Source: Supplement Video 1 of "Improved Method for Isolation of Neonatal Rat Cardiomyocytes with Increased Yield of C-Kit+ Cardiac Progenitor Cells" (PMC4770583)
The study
The authors dissociate hearts of 1- to 2-day-old Sprague-Dawley rats with enzymes (Collagenase 2 or the Matrase blend) and agitation, then spin the cells on a two-layer Percoll density gradient. Two bands form: band 1 on top of the upper layer, where stromal cells are expected, and band 2 between the layers, where cardiomyocytes and cardiac progenitor cells are expected. The bands are harvested and cultured separately on gelatin in cardiomyocyte growth medium.

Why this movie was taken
It documents living cells from one band. By the text numbering this is band 1, but the figure legend numbers the videos differently, so band 2 cannot be excluded. Transmitted-light view of unlabelled cells on a Zeiss Axiovert S100 with a digital camera; single panel, no fluorescent marker, so colour reports nothing. The enzyme used, day of culture, frame interval and scale are not stated for this movie; the related still images are from day 4.

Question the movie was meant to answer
What do the cells of this band look like in culture, and do they move or contract, and if so, where and with what timing?

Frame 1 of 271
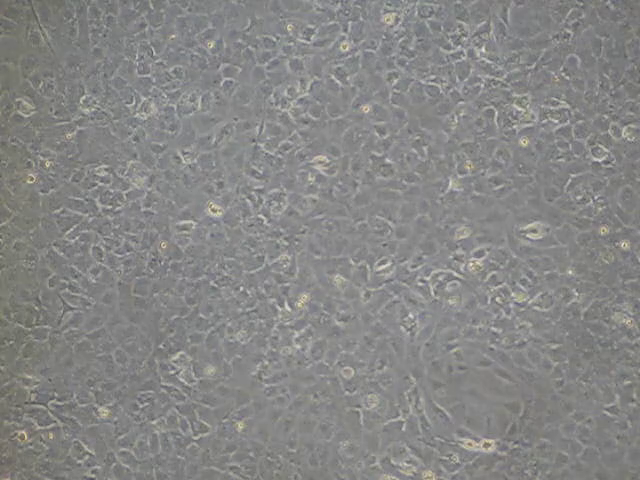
Neonatal rat heart cells have attached to gelatin and rebuilt a nearly continuous sheet after enzymes cut the matrix and junctions that held them in the heart. Thin bright outlines of flattened, mostly polygonal cells abut across most of the field, so spreading and neighbour contact are well advanced. Thin elongated cells curve along the edge of a smooth oval patch, with long branching processes beside it; the patch probably holds very flat, fibroblast-like cells, though a gap in the sheet is possible. The round, refractile bodies on top are probably loosely attached, dying or dividing cells, and the smallest may be debris; one still image cannot separate these.

In cultures like this, cardiomyocytes fire spontaneously: calcium enters through L-type channels, triggers release from the sarcoplasmic reticulum and shortens the sarcomeres. Gap junctions pass the depolarisation on, so joined myocytes beat together. Fibroblasts and other stromal cells do not beat, but they can be tugged by neighbours that do and may conduct passively between them, over up to about 300 µm in neonatal rat co-cultures [PMC10538996].

The movie therefore tests function where shape is ambiguous. If this is band 1, stromal cells should dominate, and rhythmic shortening would reveal myocytes among them; band 2 should beat more widely. Neither outline nor packing identifies myocytes here, and a single frame cannot show contraction. Later frames must show whether any movement is local or shared, and whether it repeats.

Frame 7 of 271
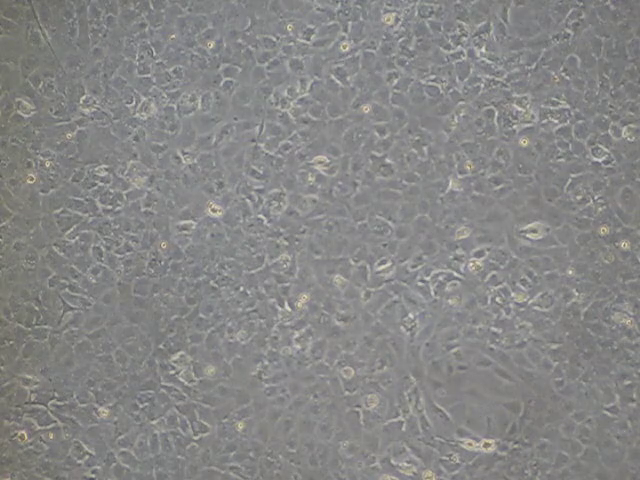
The sheet is mechanically quiet over this interval: no cell visibly shortens and relaxes, and the cell borders, branching processes and refractile bodies keep their positions relative to one another. Small changes in the sharpness of outlines, including around the bright cell near the centre, are no larger than frame-to-frame image variation, so they are not evidence of a twitch.

This quiet has two readings. Stromal cells, expected to dominate band 1, would look like this because they lack the sarcomeres and calcium-release machinery for a beat. Myocytes, if present, could equally be in diastole, with cytosolic calcium low and cross-bridges mostly detached. Neonatal rat myocytes in other cultures often rest for a good part of a second or longer between beats, and with the frame interval unstated, these seven frames may fall inside one pause. The stillness therefore does not yet favour either band, but it gives a resting baseline against which a later contraction could be recognised.

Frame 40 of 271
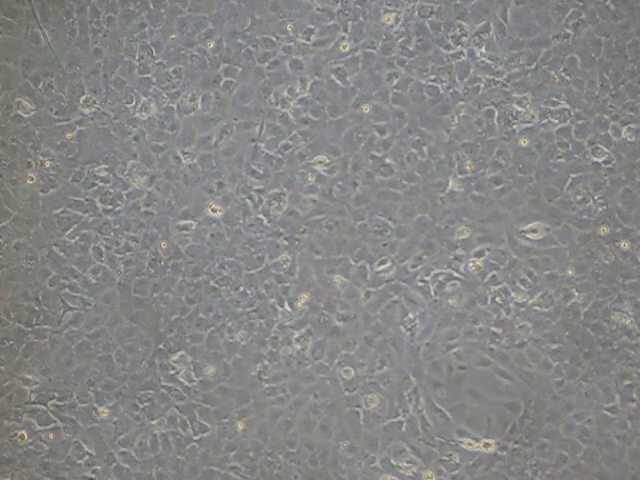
The sheet stays mechanically quiet through frame 40. I can follow no shortening and recovery in any cell or group, and the cell borders, the branching processes at the smooth patch and the refractile bodies all keep their spacing. Slight differences in outline sharpness come and go without direction, so they do not indicate contraction.

The refractile bodies add some information. They sit on or in the sheet and would be carried along if cells beneath them pulled, so their fixed positions argue against a strong, shared beat at the moments seen. They are also held firmly enough not to drift.

This longer stillness modestly favours stromal cells or non-beating myocytes over a sheet of coupled, frequently beating myocytes. It does not exclude a slow rhythm or brief, weak twitches between the sampled moments. The absence of crawling or spreading says little about motility, because fibroblasts typically take many minutes to move visibly and this interval may last only seconds.

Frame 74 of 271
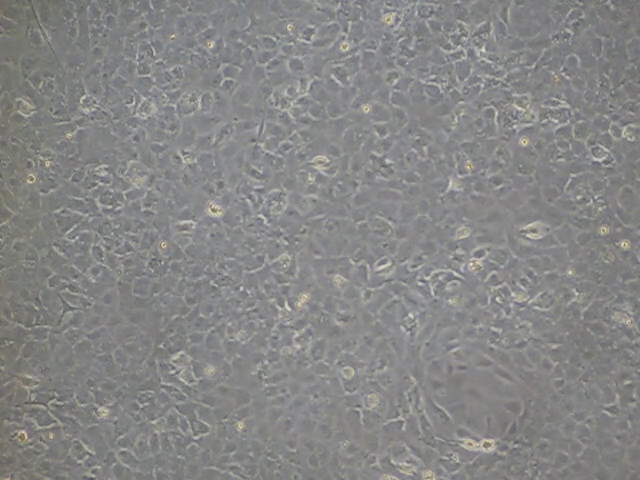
The sheet remains mechanically quiet through frame 74. No cell or group shortens and recovers, and the branching processes beside the smooth patch keep their spacing from the round cells and refractile bodies nearby. The largest change inside a cell is in one polygonal cell a short way from the thick central cells: its dark inner ring is redrawn over about five frames near frame 62 and then holds. Its borders do not draw in and its neighbours are not tugged, so this is not a twitch; image encoding or a small shift of its contents could explain it.

The repeated stillness makes frequent, strong beating of a coupled myocyte sheet less likely. Confluent neonatal rat myocytes in other cultures synchronise and beat spontaneously [PMC5943481]. In the study's companion movie, elongated, locally aligned cells contract together every 22 to 25 frames; at the same frame rate, about three such beats would fit in the record so far. Stromal cells without sarcomeres fit best, though slow-firing, immature or weakly contracting myocytes remain possible. Stillness cannot show whether calcium is cycling without visible shortening, and it does not settle which band this is.

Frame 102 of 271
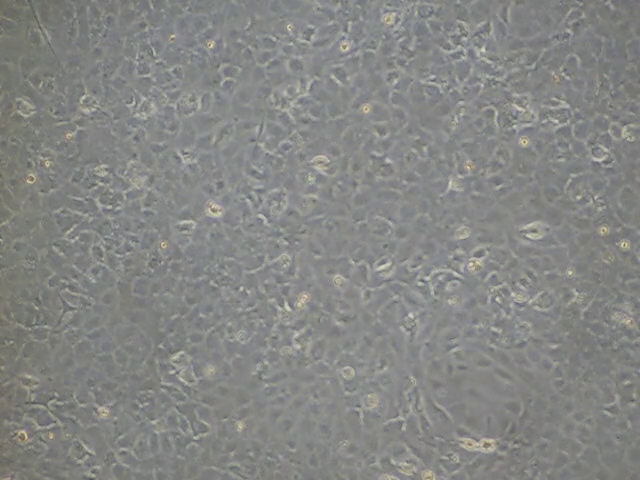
The sheet still shows no contraction through frame 102. Cells soften in outline together across the whole field from about frame 76, reach their blurriest near frames 93 to 99, and have only begun to sharpen by 102. Several round bodies, including the small one beside the bright central cell, now show concentric rings. Contracting myocytes thicken as they shorten, so a beat could in principle change contrast this way. It should also draw borders inward and tug attached neighbours, yet the central cell, the refractile bodies and the branching processes at the smooth patch keep their spacing. A uniform blur lasting more than twenty frames, with rings around small round bodies, is what a focus change produces.

The sheet therefore behaves as in the earlier intervals, and the balance of evidence is unchanged: non-beating stromal cells fit best. Quiescent myocytes, or ones shortening too weakly to displace their neighbours at this magnification, remain possible.

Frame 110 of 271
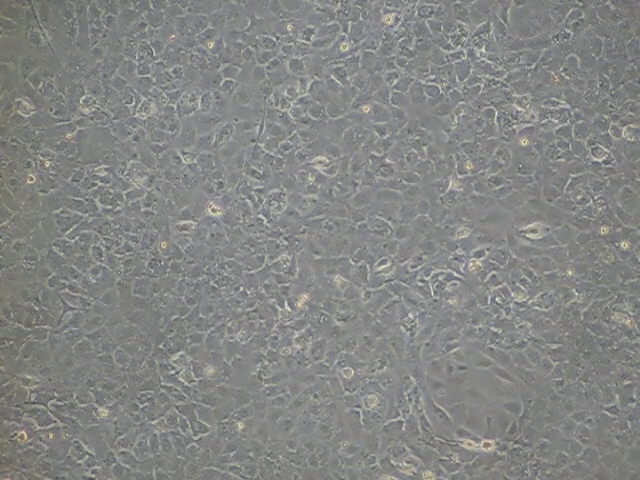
The sheet makes no visible contraction here, and its structure becomes easier to read. Outlines sharpen quickly across the whole field, passing their starting sharpness at about frame 105, while cell borders, the spindle-shaped cell and the refractile bodies keep their positions. That supports refocusing as the cause of the earlier softening, since a beat would shorten cells and tug on their neighbours.

Many polygonal cells now show granular cytoplasm, most clearly the rounded cell below and beside the bright central one. The granules are probably mitochondria, lysosomes or lipid droplets. They do not identify lineage: neonatal myocytes are rich in mitochondria, but stressed or phagocytic stromal cells can also look granular, and no sarcomere striations are resolved.

Around the smooth patch, the elongated cells and processes keep the same steady curve along its edge. They probably border a very flat, well-spread cell or group. Their steady curvature gives no sign of pulsed tension, so the case for non-beating stromal cells is unchanged.

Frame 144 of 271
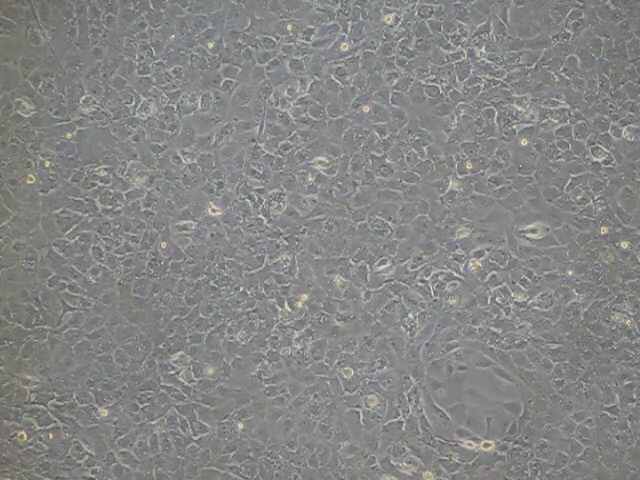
The sheet still does not beat through frame 144. No cell shortens and relaxes, and the bright central cell, the branching cells beside the smooth patch and the scattered refractile bodies keep their spacing. Outlines and granules sharpen until about frame 125 and then hold, clearer than at the start, which fits a completed refocus rather than a contraction.

The sharper view makes the smooth patch easier to interpret. Elongated cells wrap around much of it, and the short dark wedges just inside its rim, faintly visible since the first frame, stand out more clearly. These are probably gaps or folds between very thin lamellae, which would make the patch one or several extremely flat stromal cells held under steady actomyosin tension. A cell-free area ringed by neighbours remains possible: a faint darker oval lies inside, but it is too indistinct to call a nucleus. Either way, its rim does not pulse, so no beating neighbour is visibly pulling on it.

Non-beating stromal cells still fit best, with silent or weakly contracting myocytes not excluded.

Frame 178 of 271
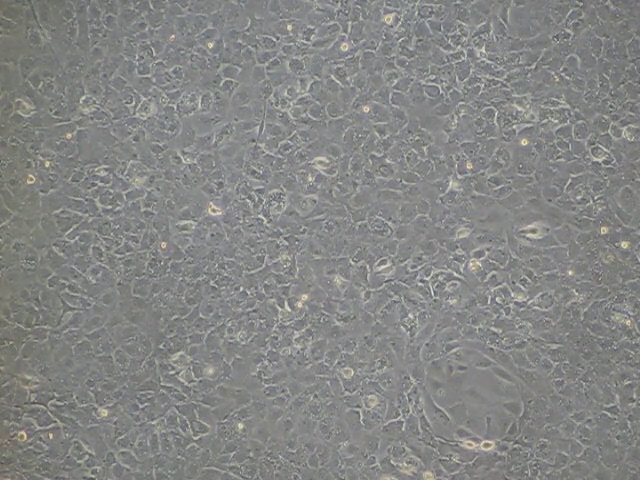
The sheet remains without a visible beat through frame 178. The polygonal cells keep their borders, the spindle-shaped cell keeps its length, and the rim of the smooth patch stays still. The bright central cell and a few similar thick cells vary slightly in internal contrast, but neither their edges nor their neighbours move inward and recover. I therefore cannot separate a weak local twitch from image variation.

The lengthening record matters more than any new detail. If the movie runs at ordinary video rate, which is not stated, about six or seven seconds have passed. Spontaneously active neonatal rat myocytes in other cultures often beat about once a second or faster, so several beats would be expected by now. A single long diastolic pause has become a less likely explanation than cells that are non-contractile or not firing. Stromal cells still fit best, though stillness alone cannot identify them: myocytes may be electrically silent, or may shorten too little to see at this magnification.

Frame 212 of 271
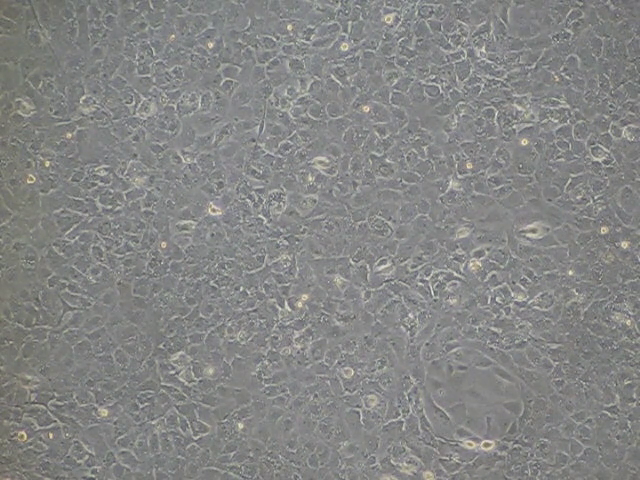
The sheet does not visibly beat between frames 178 and 212. Borders, the spindle-shaped cell and the rim of the smooth patch hold their positions, and slight changes in the texture of the granular cells are no larger than image variation.

The most informative cells are the few thick, lens-shaped ones, including the bright central cell. Their phase brightness suggests they are rounder and less spread than the polygonal cells. Poorly spread myocytes can look like this, but so can stromal cells that are rounding up, detaching or dying. If any were beating strongly, their ends should draw in and their neighbours should follow; neither happens here. They are therefore either non-contractile, not firing, or shortening too weakly to see.

Non-beating stromal cells remain the best fit, as expected for band 1, but without a lineage marker or calcium signal, this added quiet does not exclude silent myocytes or establish which band was filmed.

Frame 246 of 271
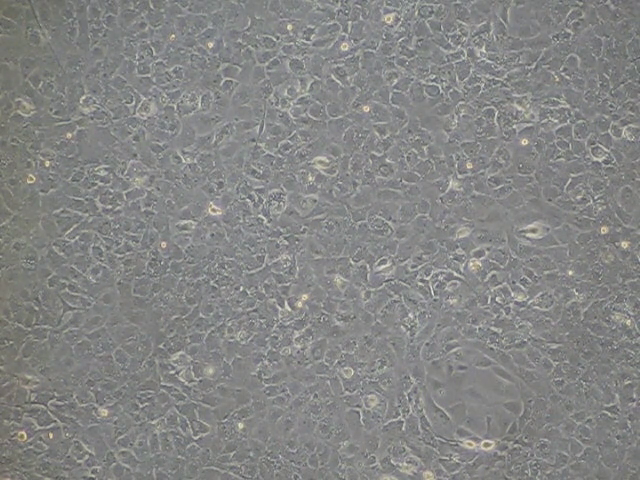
The sheet stays mechanically quiet through frame 246. The thick central cell, the granular rounded cell beside it and the spindle-shaped cell keep their outlines and spacing, and the rim of the smooth patch does not pulse. Slight softening of texture has no direction or recovery that would suggest shortening.

The continued quiet argues mainly against regular, strong beating. It says less about rare beats, or about myocytes whose force is too small to stretch the tightly joined cells around them.

My earlier notes treated "stromal" too much as one type. The close polygonal packing, with few spindle-shaped cells, is less typical of fibroblasts alone. It could reflect crowded fibroblasts, endothelial or epicardial-type cells, or flattened non-beating myocytes. All could hold steady junctional tension without rhythmic shortening, so this interval supports a non-beating population but identifies neither its lineage nor the band.

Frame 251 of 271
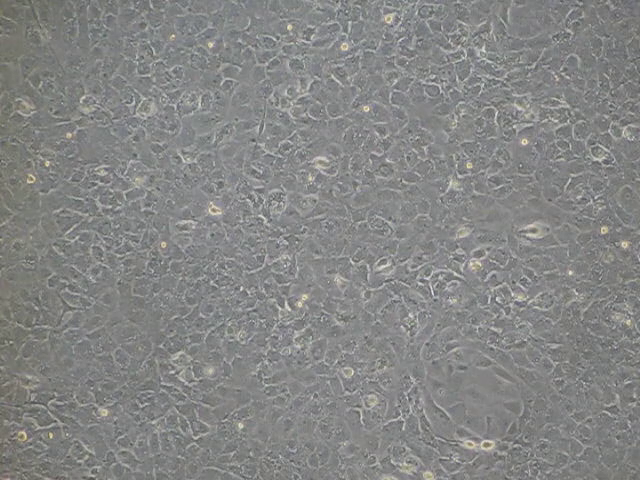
The sheet does not visibly contract over these five frame steps. The thick central cell, the granular rounded cell near it and the paired refractile bodies below keep their spacing. Fine texture changes abruptly over the whole field at frame 251, but it does so as patternless grain from image encoding: the ends of the thick cells do not draw in and the adjoining borders are not pulled, so it is not the start of a shared beat.

This stretch adds little on its own. At ordinary video rate, which is not stated, it would last about a fifth of a second, long enough to catch the start of a twitch but short enough to fit inside one diastolic pause. Its value is in extending the earlier quiet: the cells are probably holding steady junctional and adhesive tension through non-muscle actomyosin, without calcium-triggered sarcomere shortening strong enough to see. A non-beating population still fits best, with silent or very weakly contracting myocytes not excluded and the band unresolved.

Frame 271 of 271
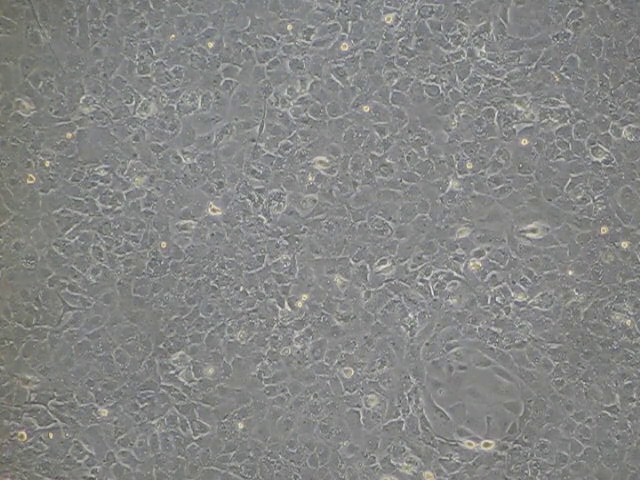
The sheet ends the movie without a visible beat: between frames 251 and 271 the thick central cell, the granular cell beside it and the spindle-shaped cell keep their lengths and spacing, and the rim of the smooth patch does not pulse. Fine granule texture varies without direction, so it reports neither shortening nor organelle transport.

At about 30 frames per second, which is not stated, the whole record would span roughly nine seconds. Spontaneously beating neonatal rat myocytes in other cultures can exceed 100 beats a minute [PMC3440323]. The elongated cells of the companion movie contract together every 22 to 25 frames, so, at the same frame rate, about eleven such beats would fit in these 271 frames. A vigorous coupled rhythm is therefore very unlikely here. The cells are probably held by steady adhesion and non-muscle actomyosin tension.

The film shows a confluent, mostly polygonal, non-beating population. Its contrast with the beating companion sheet favours the stromal cells expected in band 1, without proving it. Silent, rarely firing or weakly shortening myocytes are not excluded. The record is also probably too short to judge crawling or division; the paired round bodies at the patch rim could be daughter cells or dying cells.

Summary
The cultured heart cells form an almost continuous sheet on gelatin, mostly of closely joined polygonal cells, with a few spindle-shaped cells, thick lens-shaped cells and round refractile bodies. Adhesion to the gelatin and neighbours, with steady non-muscle actomyosin tension, probably holds it in shape. Working cardiomyocytes in such a sheet would add a faster process: calcium-triggered sarcomere shortening, spread through gap junctions and passed mechanically to attached neighbours.

No such process is visible from frame 1 to 271. Borders, spindle-shaped cells, refractile bodies and the rim of the smooth patch keep their spacing. The whole sheet softens from about frame 76, is blurriest near 93–99, regains its starting sharpness at about 105 and is sharper still from about 125 onward, revealing granular cytoplasm. This is refocusing, because round bodies gain concentric rings and nothing is displaced. A change of fine grain at frame 251 comes from image encoding. No clock is shown; at an assumed 30 frames per second the record lasts about nine seconds, enough for several beats but too short to judge crawling or division.

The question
The movie answers most of it. It shows what the cells look like: a near-confluent, mainly polygonal, granular sheet, best seen in frames 144, 212 and 271. I saw no contraction or migration, local or shared, so there is no beat location or timing to report. The companion movie shows what a beat looks like in this study: elongated, locally aligned cells contract together across the field every 22–25 frames. At the same frame rate about eleven such beats would fit here, and none appears. Repeated inward movement of about one-twentieth of a cell width in a single cell should have been detectable; weaker, rarer or purely electrical activity is not excluded. The contrast favours band 1 stromal cells for this movie, but without markers it proves neither lineage nor band.

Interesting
First, elongated cells ring an oval smooth patch with dark wedges just inside its rim, present from the first frame and clearest in frames 144–271. It could be one or more very flat cells, a fluid-filled dome or a cell-free gap; a faint darker oval inside is too indistinct to call a nucleus. The structure is clear; its identity is uncertain. Nuclear, membrane and actin staining with confocal sections would separate these.

Second, close polygonal packing, unlike the elongated, locally aligned cells of the beating companion sheet, suggests that this sheet may include endothelial or epicardial-type cells, or flattened silent myocytes, as well as crowded fibroblasts. I am moderately sure of the packing, but not of lineage. Staining for CD31, WT1, vimentin and cardiac troponin T would test this; calcium imaging with electrical pacing would reveal excitable but quiet myocytes.

Third, two bright round bodies sit side by side at the patch rim throughout. They could be daughter cells after division or dying cells; confidence is low, because their origin was not filmed. Hours of time-lapse with a DNA dye, phospho-histone H3 and annexin V would distinguish them.

